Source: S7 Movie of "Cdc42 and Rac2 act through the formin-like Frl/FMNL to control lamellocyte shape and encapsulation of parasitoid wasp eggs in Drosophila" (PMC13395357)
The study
The authors examine the cytoskeleton and shape of lamellocytes, very large, flat blood cells of Drosophila larvae that help to enclose parasitoid wasp eggs. They use high-resolution and live imaging, drugs, atomic force microscopy and cell-type-specific RNAi.

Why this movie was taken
It is part of the basic description of the lamellocyte cytoskeleton, using drugs that act on one of its two main filament systems. Cells were isolated from hop[Tum-l] mutant larvae, which make many lamellocytes without wasp infection, and plated on concanavalin A-coated surfaces. They express Lifeact-GFP (shown in grey), which labels F-actin, under Tep4-Gal4. Left panel: treated with colchicine, which depolymerises microtubules. Right panel: treated with latrunculin A, which depolymerises actin filaments. There is no untreated panel. Microtubules are not labelled. Ex vivo spinning-disk confocal time-lapse, one image every 60 s for 8 h; clock in h:min. Scale bars 10 µm. The doses used for this movie and the exact time of drug addition are not stated.

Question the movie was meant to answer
What happens, if anything, to the shape, size, surface and F-actin of lamellocytes over time under each drug?

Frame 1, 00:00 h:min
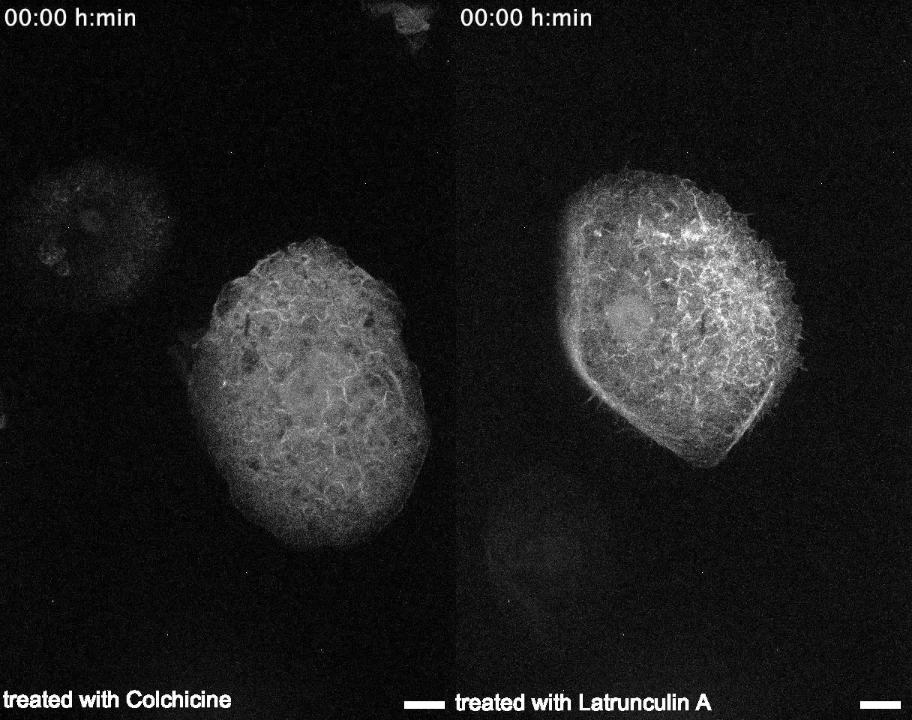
Lamellocytes are built to spread thin and wrap around a wasp egg, so they must hold a very broad, flat shape. In animal cells generally, cortical actin carries tension and drives edge protrusion, while microtubules resist compression, position organelles and restrain contractility through Rho regulators such as GEF-H1. Removing each system in turn asks which one keeps this cell flat and intact; concanavalin A helps by binding surface sugars and anchoring the cell.

Both main cells are still widely spread, roughly 60 by 75 µm. The colchicine-treated cell has thin, curved F-actin strands scattered through a strong diffuse signal, probably largely unbound Lifeact-GFP, and dark spots that are probably vesicles or other organelles excluding the reporter. Its margin is gently lobed at one end. The latrunculin-treated cell still has abundant F-actin: a dense, branching meshwork on one side of the nucleus, bundles along its straighter edges and short spikes around much of the rest of its margin. Latrunculin, which sequesters actin monomers, has therefore not yet emptied its filament pool. Dimmer neighbours probably express less reporter or lie out of focus.

Because the time of drug addition is unknown and there is no untreated cell, differences between the two cells could be early drug effects or natural variation.

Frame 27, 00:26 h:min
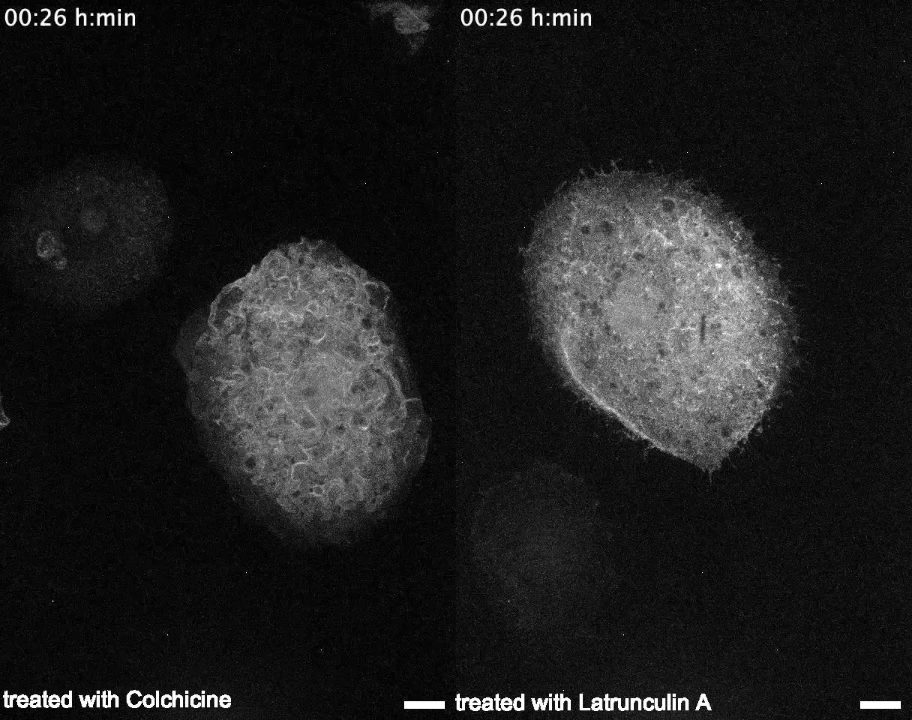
Latrunculin is now dismantling the F-actin network, and the cell spreads rather than collapses. The meshwork beside the nucleus thins steadily into short fragments and puncta while diffuse signal evens out, as expected when sequestered monomers cannot replace filaments lost to turnover. The marginal bundles last longer, probably because crosslinked filaments turn over slowly, though they are fading too. The formerly straight side nearest the nucleus bows outward by about 10 µm, mostly after the first 10 minutes, while the opposite margin barely moves. Loss of contractile tension there could let adhesion or microtubules push the edge out; a raised edge settling onto the concanavalin A could look similar. Fine spikes now ring the margin, so some actin probably persists in them.

The colchicine-treated cell nearly keeps its footprint, but a thin, dim flap rounds out beyond the pointed corner facing its neighbour, so its edge can probably still advance, although noise at 00:00 may have hidden part of it. Elsewhere its F-actin strands become denser and ridge-like, and a dim rim emerges around a brighter body. This fits rising Rho-driven contractility or surface folding, neither measured here.

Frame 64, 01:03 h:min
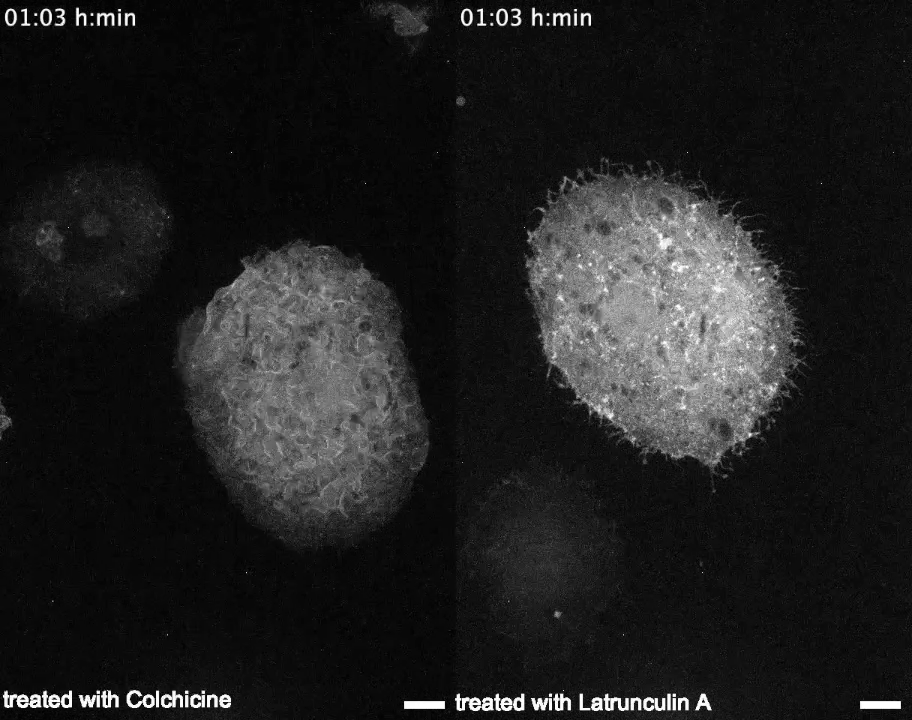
Latrunculin has now broken the remaining F-actin network into isolated foci, yet the cell stays flat. The bundle along the side nearest the nucleus fragments into beads over about 20 minutes, while bright clumps grow and merge across the cell body. In other cells, latrunculin-resistant filaments gather into similar aggregates, so this is probably collapse of leftover actin rather than new assembly. The outward bowing has stopped. The marginal spikes lengthen, some curved or knobbed, and the edge between them looks slightly scalloped; they are probably adherent retraction fibres exposed by a small withdrawal, although persistent filopodia are possible. Microtubules and concanavalin A adhesion could both be holding the footprint.

The colchicine-treated cell also keeps its footprint. Its large marginal folds disappear and the brighter body extends over much of the dim rim, while short, wavy F-actin strands spread more evenly and rearrange within minutes, so its actin remains dynamic. This refilling weakens the earlier suggestion of sustained contraction and favours surface folding or ruffling.

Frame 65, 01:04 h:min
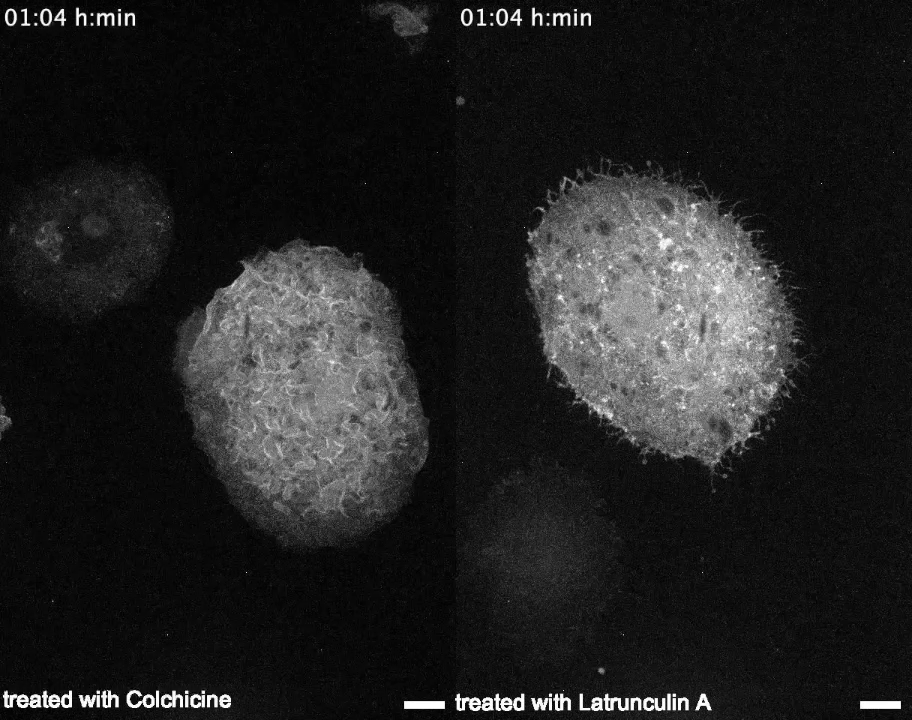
Neither cell measurably changes its architecture in this minute. In the colchicine-treated cell, the longer F-actin strands, including the forked one near the far end, keep their positions, so these ridges last at least a minute even if they rearrange over several. They look crisper across the whole cell at once, while the dim neighbour's detail changes too, which points to focus or video compression rather than new actin assembly.

The clearer view qualifies the previous note: an F-actin-rich ridge still runs along the side facing the neighbour, with a thin, dim flap of cell beyond it, so marginal folding has not entirely disappeared. The ridge is probably a fold or ruffle of the upper surface, though a cortical bundle could look similar.

In the latrunculin-treated cell, the actin clumps and marginal spikes stay almost in place. This fits slowly changing remnants and spikes held by adhesion, and the flat footprint persists.

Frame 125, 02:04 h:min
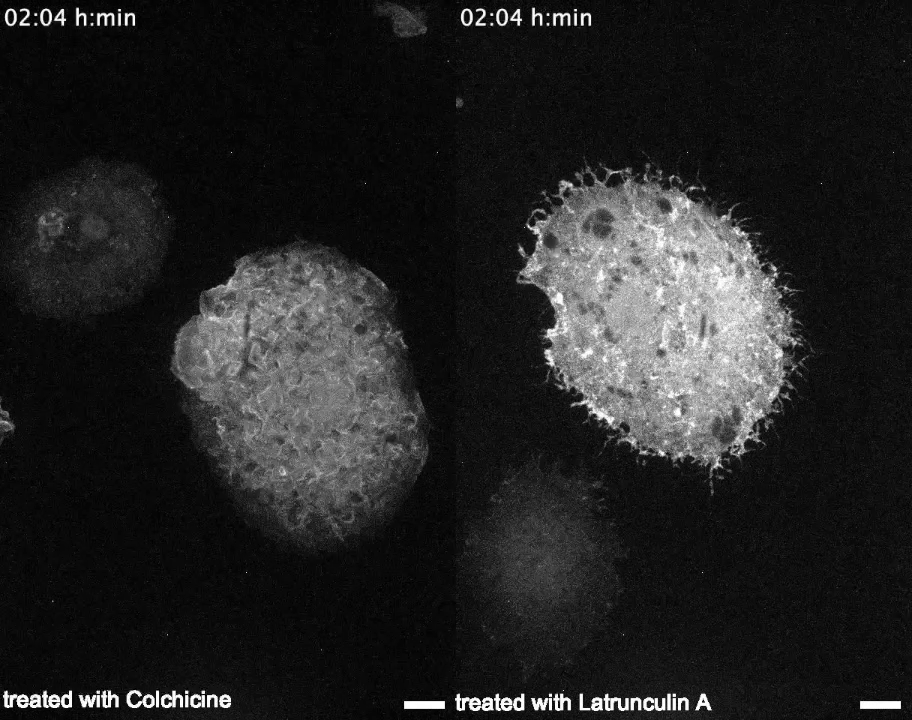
The latrunculin-treated cell is now losing its hold on part of its margin. The side nearest the nucleus, which had bowed outward, begins to indent by about 01:20 and is clearly concave by 01:36. By the end, a smooth notch, roughly 5 µm deep, has opened beside a pointed corner. Along the adjoining end, scalloped edge hangs between branched, knobbed fibres. Arcs between fixed points fit membrane tension pulling in a poorly supported edge while adhesions hold, which strengthens the retraction-fibre reading. Residual actomyosin tension could contribute. Dark, reporter-excluding compartments enlarge or cluster at both ends, probably as swelling or fusing vacuoles. Most of the footprint remains. Signal rises gradually in all four cells of both panels while the background stays flat, so the general brightening is probably reporter accumulating rather than new F-actin.

The colchicine-treated cell keeps its outline. The thin flap facing the neighbour fills within about 30 minutes into a rounded lobe some 15 µm across, and its bordering ridge breaks up. Cytoplasm probably flowed in, or the overlying fold relaxed. The short strands keep rearranging, so actin remodelling persists despite colchicine.

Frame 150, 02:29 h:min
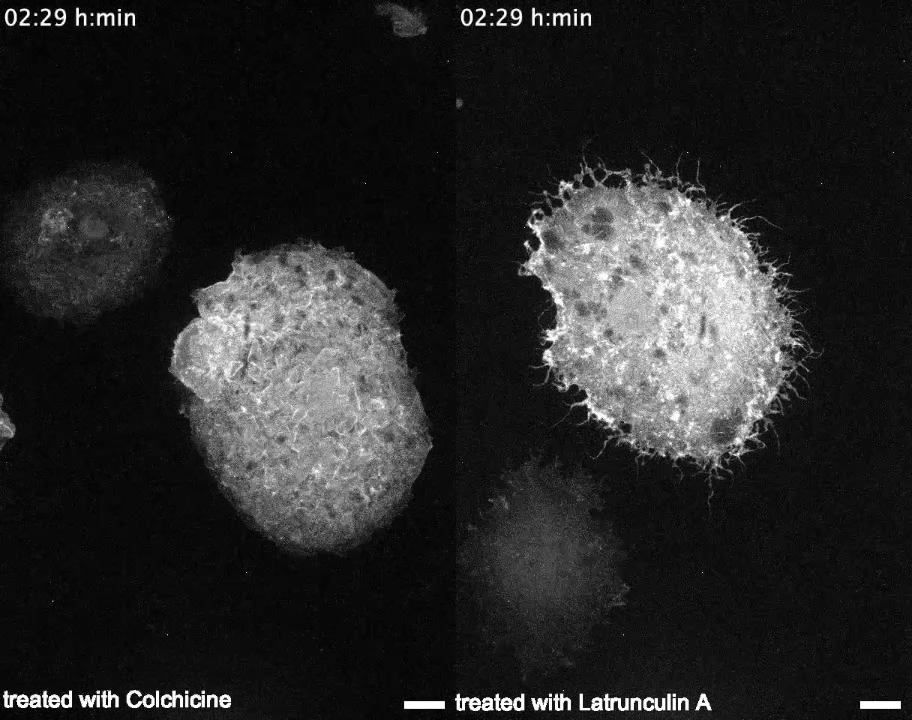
The colchicine-treated cell keeps remodelling its F-actin without losing its spread shape. Over about 25 minutes, the wavy strands in the half away from the rounded lobe give way to shorter strands, puncta and a finer meshwork, while the dim rim there fills to a clearer edge. This fits ruffles or folds relaxing as the cell flattens, and argues against progressive contraction. A focal plane settling nearer the substrate could look similar, since the neighbour also sharpens. The lobe persists and gains denser F-actin.

The latrunculin-treated cell retreats only slightly. Its notch stays open and a smaller indentation forms farther along the same side, so detachment remains local. Marginal fibres look longer, and some tips now lie several micrometres beyond their earlier visible positions. Retraction alone cannot extend a tip, so the earlier retraction-fibre reading may not cover every spike; residual filopodial growth, or thin fibres simply coming into focus, could explain these. Actin clumps persist, consistent with slowly turning-over remnants.

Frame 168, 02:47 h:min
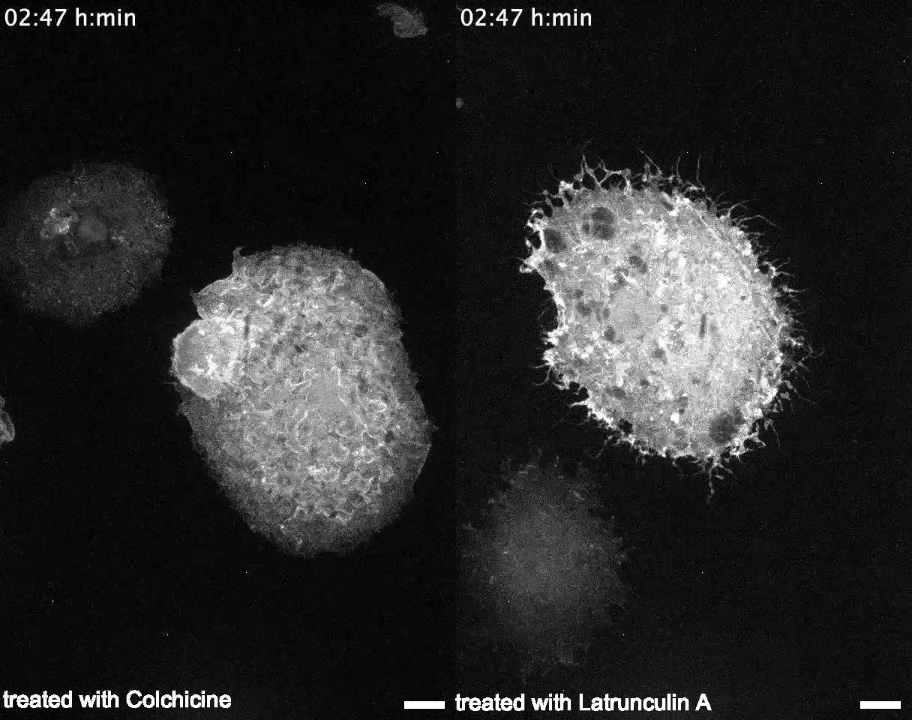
The colchicine-treated cell keeps turning over its F-actin within a nearly fixed footprint, so losing microtubules has not stopped actin assembly. The rounded lobe gains coarse internal F-actin patches and a brighter border over these 18 minutes. Its signal rises relative to the rest of the cell, which suggests local actin accumulation or a thickening lobe rather than a focus change alone. Elsewhere puncta give way to longer wavy strands, and a dim, smooth rim reappears around the half away from the lobe. The filling noted at 02:29 was therefore reversible: the thicker, ruffled body probably cycles inward and outward over an adherent margin, with contractility and surface folding both possible drivers.

The latrunculin-treated cell holds its notched outline. Most marginal fibres keep their length, but at least one on the far margin now reaches about 2 µm farther, so slow growth remains possible. At both ends, clustered dark compartments become rounder and more distinct, the larger about 8 µm across. This supports vacuole fusion or swelling, though neither membrane nor contents are labelled.

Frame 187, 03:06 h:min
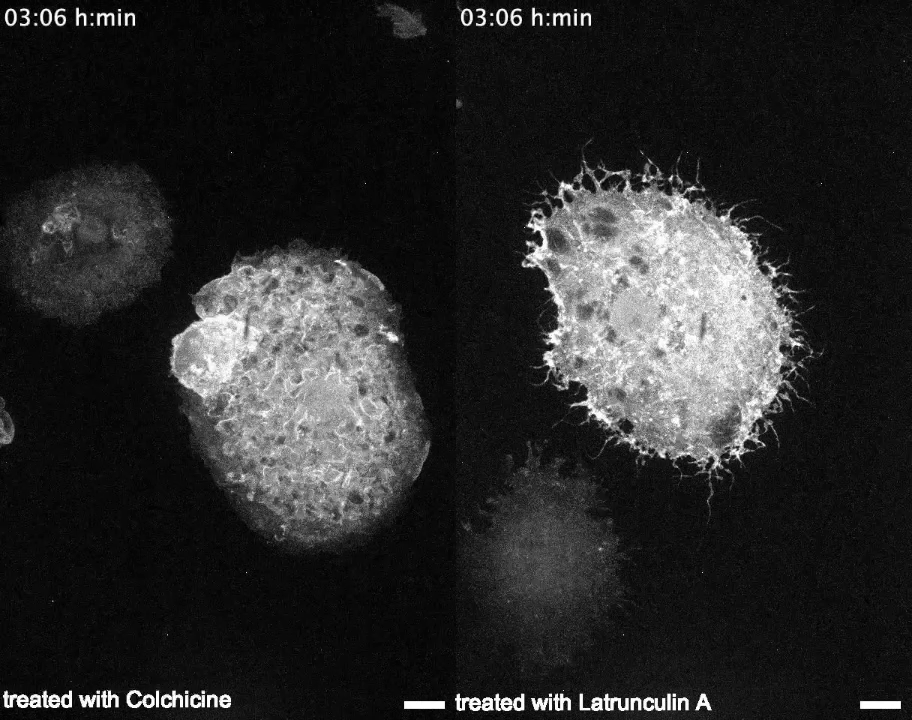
The colchicine-treated cell is again drawing its thicker, F-actin-rich body inward while its thin margin stays attached. The body edge sharpens and the rim beyond it dims, most clearly below the lobe and along the opposite side. On that opposite side, compact F-actin patches appear after about 13 minutes and brighten at the body's edge, probably where ruffles or folds bunch up. This repeats the earlier inward phase and fits actomyosin contraction, now possibly less restrained without microtubules, though myosin is not labelled and surface folding could suffice. The rounded lobe stays the same size but keeps its strong signal. More dark, reporter-excluding spots stand out across the body, probably vesicles, or gaps between folds.

The latrunculin-treated cell keeps its notched footprint and marginal fibres. Its actin clumps look finer against the rising diffuse signal, but for one minute, at 03:05, the haze dims and many compact clumps stand out clearly, with few longer strands. The clumps have therefore not dissolved; brightening reporter mostly hides them, which fits slowly turning-over remnants. The large dark compartments become less round and less distinct, which weakens the case for steady vacuole swelling.

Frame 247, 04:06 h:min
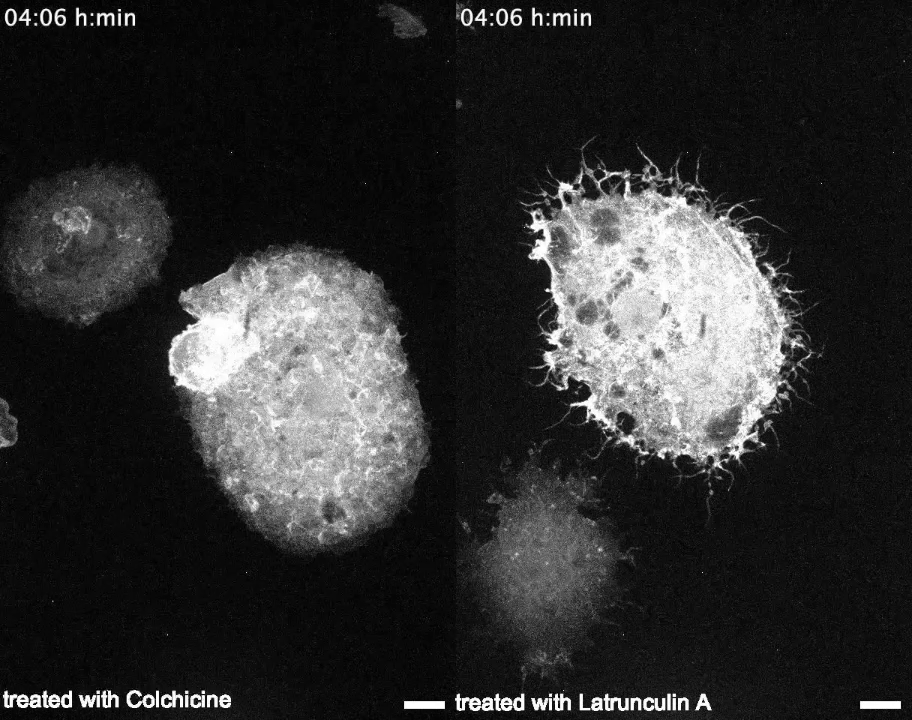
The colchicine-treated cell releases a rapid series of F-actin bursts within a fixed footprint. By about 03:36 its textured body has refilled most of the dim rim and many dark spots have faded, a second inward-outward cycle that argues against sustained contraction. Bright patches then light up across the surface in three pulses, at about 03:52, 03:58 and 04:02, each fading within a few minutes. The neighbour's texture does not pulse with them, so they are probably waves of ruffling rather than focus shifts. The lobe keeps its size, but its strong signal spreads inward and the neighbouring flap ends in a sharp corner, consistent with folding under tension.

The latrunculin-treated cell keeps its notched footprint, while some far-margin fibres lengthen by 1 to 2 µm, which slow growth or a sharper fringe could explain. Rounded dark compartments enlarge beside the nucleus, reviving vacuole swelling or fusion. A thin F-actin line emerges just inside the margin farthest from the nucleus from about 03:36. It could be a residual cable gathering, some reassembly, or the edge of a thicker body pulling inward. The dimmer neighbour also loses margin: a concave gap opens on its side facing the main cell, bordered by knobbed fibres.

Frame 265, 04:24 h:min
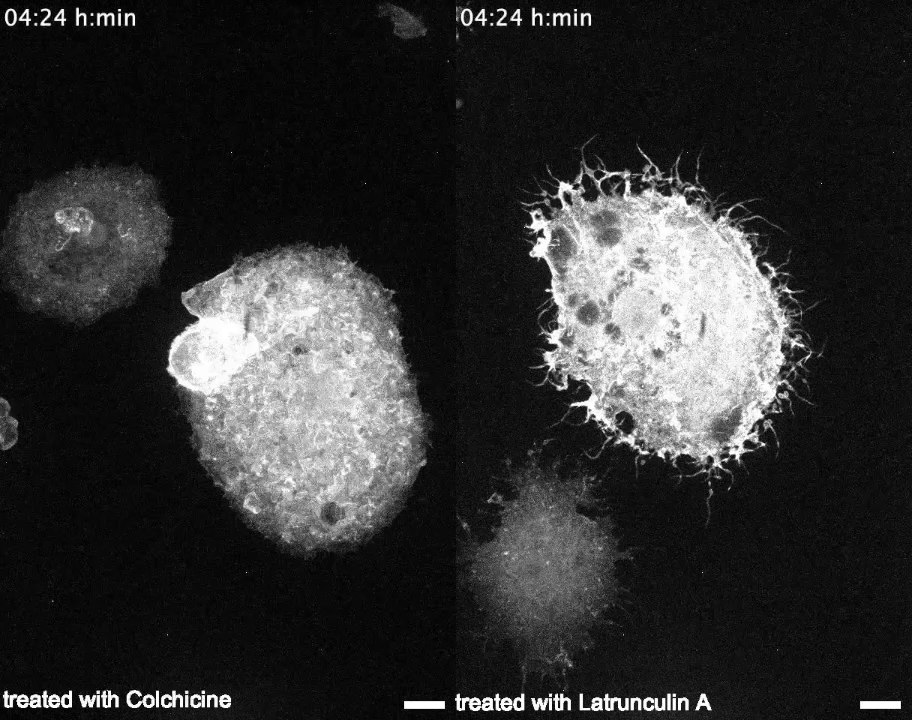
The colchicine-treated cell produces another brief burst of F-actin, then returns to a finer surface texture without changing its footprint. Around 04:09, thick patches light up near the margin away from the lobe and are largely gone three minutes later, much like the preceding pulses. A small flap also pushes out below the lobe and withdraws by about 04:18. Such rapid reversal fits transient ruffling and shows that edge protrusion still works under colchicine. The longer strands then give way to short segments and puncta. The lobe stays the same size, but its border grows smoother and the cleft beside the neighbouring flap becomes clearer. It is probably a stable, actin-rich bulge or fold, since it outlasts these bursts.

The latrunculin-treated cell keeps its notched outline and adherent fibres. The thin F-actin line inside its far margin persists, partly masked as the surrounding signal saturates, so it is a lasting structure, whether a residual cable or the edge of the thicker body. Beside the nucleus, one dark compartment stays round and distinct while others shrink or fade, so vacuole growth is not uniform.

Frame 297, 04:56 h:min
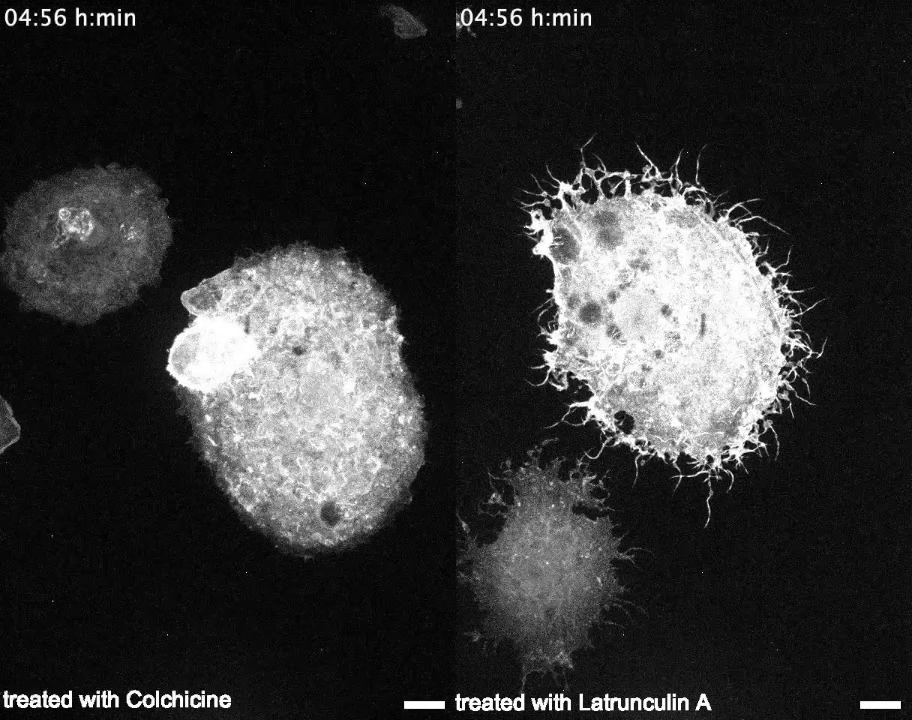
The latrunculin-treated neighbour still gives up parts of its margin. Along the side facing the main cell, the gaps that opened earlier widen slightly over the half hour, leaving knobbed, branched fibres spanning or bordering them. Cell body lying withdrawn between fibres supports the retraction-fibre reading and suggests that weakened edge support is not peculiar to one cell. The main cell barely changes its notched outline, so its remaining attachments still resist withdrawal, but several far-margin fibres look 1 to 2 µm longer. The fringe sharpens at the same time, so focus may contribute alongside slow growth. Its dark compartment at the end away from the notch fades and several near the nucleus become smaller or less distinct, again arguing against steady vacuole swelling.

The colchicine-treated cell keeps its footprint. Its lobe now saturates over about half its area; because the whole cell is brightening too, this does not by itself show further thickening or F-actin accumulation. The adjoining flap develops rounded, F-actin-outlined contours, probably folds or small blebs, though internal vesicles are possible. Elsewhere short strands and puncta keep rearranging, and a dim rim reappears around the end away from the lobe, a modest inward shift of the thicker body.

